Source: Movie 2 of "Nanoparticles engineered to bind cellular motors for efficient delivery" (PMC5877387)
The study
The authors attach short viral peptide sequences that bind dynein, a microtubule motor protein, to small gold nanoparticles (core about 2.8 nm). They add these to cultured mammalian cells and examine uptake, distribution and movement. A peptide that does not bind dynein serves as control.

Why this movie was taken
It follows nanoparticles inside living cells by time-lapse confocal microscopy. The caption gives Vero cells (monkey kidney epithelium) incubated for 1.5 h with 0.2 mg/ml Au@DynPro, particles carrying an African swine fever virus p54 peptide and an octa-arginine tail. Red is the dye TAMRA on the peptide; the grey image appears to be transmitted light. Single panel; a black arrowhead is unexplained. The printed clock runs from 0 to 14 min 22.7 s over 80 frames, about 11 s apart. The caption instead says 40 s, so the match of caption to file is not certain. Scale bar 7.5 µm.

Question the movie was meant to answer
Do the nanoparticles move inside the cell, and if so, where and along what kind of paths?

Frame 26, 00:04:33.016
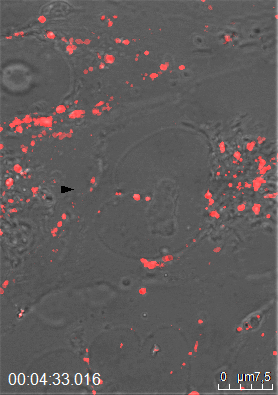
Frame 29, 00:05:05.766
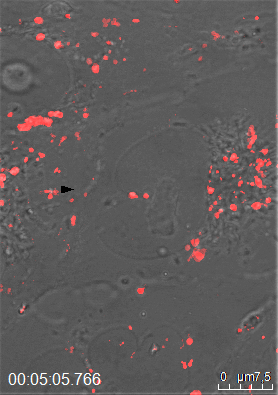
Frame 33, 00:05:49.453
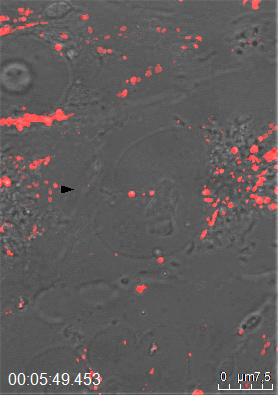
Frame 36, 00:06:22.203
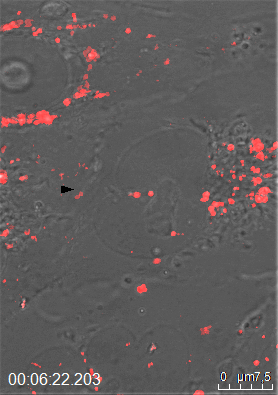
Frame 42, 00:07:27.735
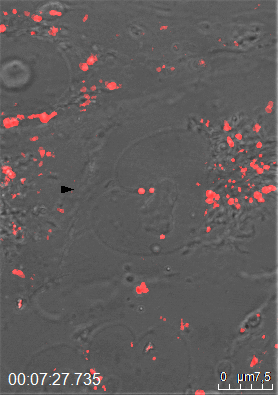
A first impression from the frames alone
A peripheral group of initially almost unlabelled organelles becomes a TAMRA sink. Seen in frames: the dark and bright granules are clear by about frames 26-33 with little TAMRA. Label then builds in and among them, and the patch ends as the most heavily loaded outlying site (the notes measured under 1 to about 9 square micrometres). The granules themselves are hard to see in the first frames, so the patch may also assemble or come into focus. Established knowledge: kinesins carry lysosomes outward, and endosomes can fuse with existing lysosomes. Inference: incoming endosomes may dock among these organelles or transfer label into them. Net outward accumulation is the opposite of the simple prediction for dynein-binding cargo if minus ends lie near the nucleus.

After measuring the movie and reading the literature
Nanoparticle label gathers far from one nucleus
In one patch of one cell, nanoparticle label and dark granules both build up far from the nucleus over about ten minutes, most likely because labelled organelles arrive there; only 1 of 23 granules followed there looked as if it gained lasting label in place.

The tests that would settle this cannot be run here: there is no z-stack, organelle dye, motor test or control-peptide movie, and the case is one patch in one cell.

The first reader saw almost unlabelled organelles far from the nucleus in the upper-left cell become a TAMRA sink. The gain is real. Red area rises from about 0.2 to 7.3 square micrometres, with a small early rise lost by frames 36-40 and a sustained rise from about frame 45. It holds in four of four boxes, though the innermost falls back at the end, and labelled pixels do not brighten.

The idea of a waiting set of empty organelles needs correcting. Early frames show mostly threads and few granules. Dark spots rise about fivefold, while counts over the nucleus stay flat and in the right-hand cloud fall slightly; a box just below the patch also rises. So the patch is assembling, or partly coming into focus, while label builds.

Do granules fill in place? Of 23 granules that could be followed for eight or more frames, 15 never turned red, 2 were red throughout, 1 lost label and 5 changed, of which 1 became lastingly red. Transfer into residents is therefore not the common event among slow granules. Fast granules and label below the display threshold escape this test.

Does label arrive? It is often present on the nuclear side of the patch, 16 of 80 frames against 1, 1 and 0 on the other sides, and rises there together with the patch. One group of dark granules appears to move in at frames 19-26. Several results go against a simple outward stream. Slow linked granules move toward the nucleus more often than away (26 against 15 of 146), the early label was not kept, approach red does not lead patch gain, and loss nearer the nucleus is not matched in time or amount. Arrival and retention is still the best account, at about 60%, with focus drift the main rival at about 20%.

Seen: growth of label and granules together, mostly unchanged label state of the granules followed. Untested: organelle type, motor, retention, and any role of the peptide. Outward lysosome placement (PMC3240744) and gold in moving endosomes and lysosomes (PMC5460036) are known. The source states that particles also move to the periphery, but none of its five figures or its supplement follows such a patch. Movie 1 shows no matching gain. What remains is a modest single case.

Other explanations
1. A loaded patch drifts into focus (no z-stack to test it): about 20%. For: texture rises in a granule-poor box (1.9 to 2.9) and over the nucleus (2.4 to 3.7), and dark spots rise in the box below the patch (0.6 to 2.6). Against: dark spots over the nucleus and in the right cloud do not rise; the resident granule keeps strong contrast over frames 21-69; a bright bead was found in the patch in 5 of 7 frames sampled, missing at its expected place in 2.
2. Label transferred into granules already there, as the main source: about 12%. For: spots touching red rise from 0.03 to 0.39, and 1 of 23 tracks gains lasting label. Against: 15 of 23 never turn red and 1 loses label; most of the contact follows red density (offset 0.28). Fast or sub-threshold transfer cannot be excluded.
3. Entry from the right edge or the strip above: about 5%. For: brief red at the right in frame 16 (53 px), a slow rise there to 36 px by frame 80, and red above in frames 17-18, 52-53 and 58. Against: small and brief beside the left strip.
4. Display gain or bleaching: about 3%; redness is constant.

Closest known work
Nearest: PMC5877387 (source, opened): same particles, states movement to the periphery in general. What is left as new is only the time course of one distal patch and the label state of the granules in it.
PMC5460036 (opened, passages): gold particles in endosomes and lysosomes moving on microtubules, with chase-and-merge, kiss-and-run and back-and-forth; lysosomal label mainly perinuclear; no distal gathering described in the passages read.
PMC3240744 (opened, passages): Arl8 and SKIP link lysosomes to kinesin-1 and peripheral placement; no nanoparticles.
PMC3861458 (opened, passages): LC8-binding peptides on fluospheres injected in Drosophila oocytes gather round the nucleus; opposite direction, different cell and entry route.
PMC9452499 and PMC5026700 (search openings only, not opened): bidirectional lysosome transport; late endosome-lysosome kissing and fusion.

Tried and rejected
Redistribution from the nuclear side: dropped, since zone timing and totals do not support it. 'Nothing enters from the right': withdrawn, brief red is there. Granules streaming outward as a general claim: narrowed to one group linked by eye, since slow linked spots go mostly the other way. Lag correlation gave no transit time. First automatic resident track hopped after about frame 43 and was replaced. The uniform contact null overstated the excess; the 9 px offset was used. Wide-area drift gave zero because arrowhead and clock are fixed, and late local estimates were unreliable.

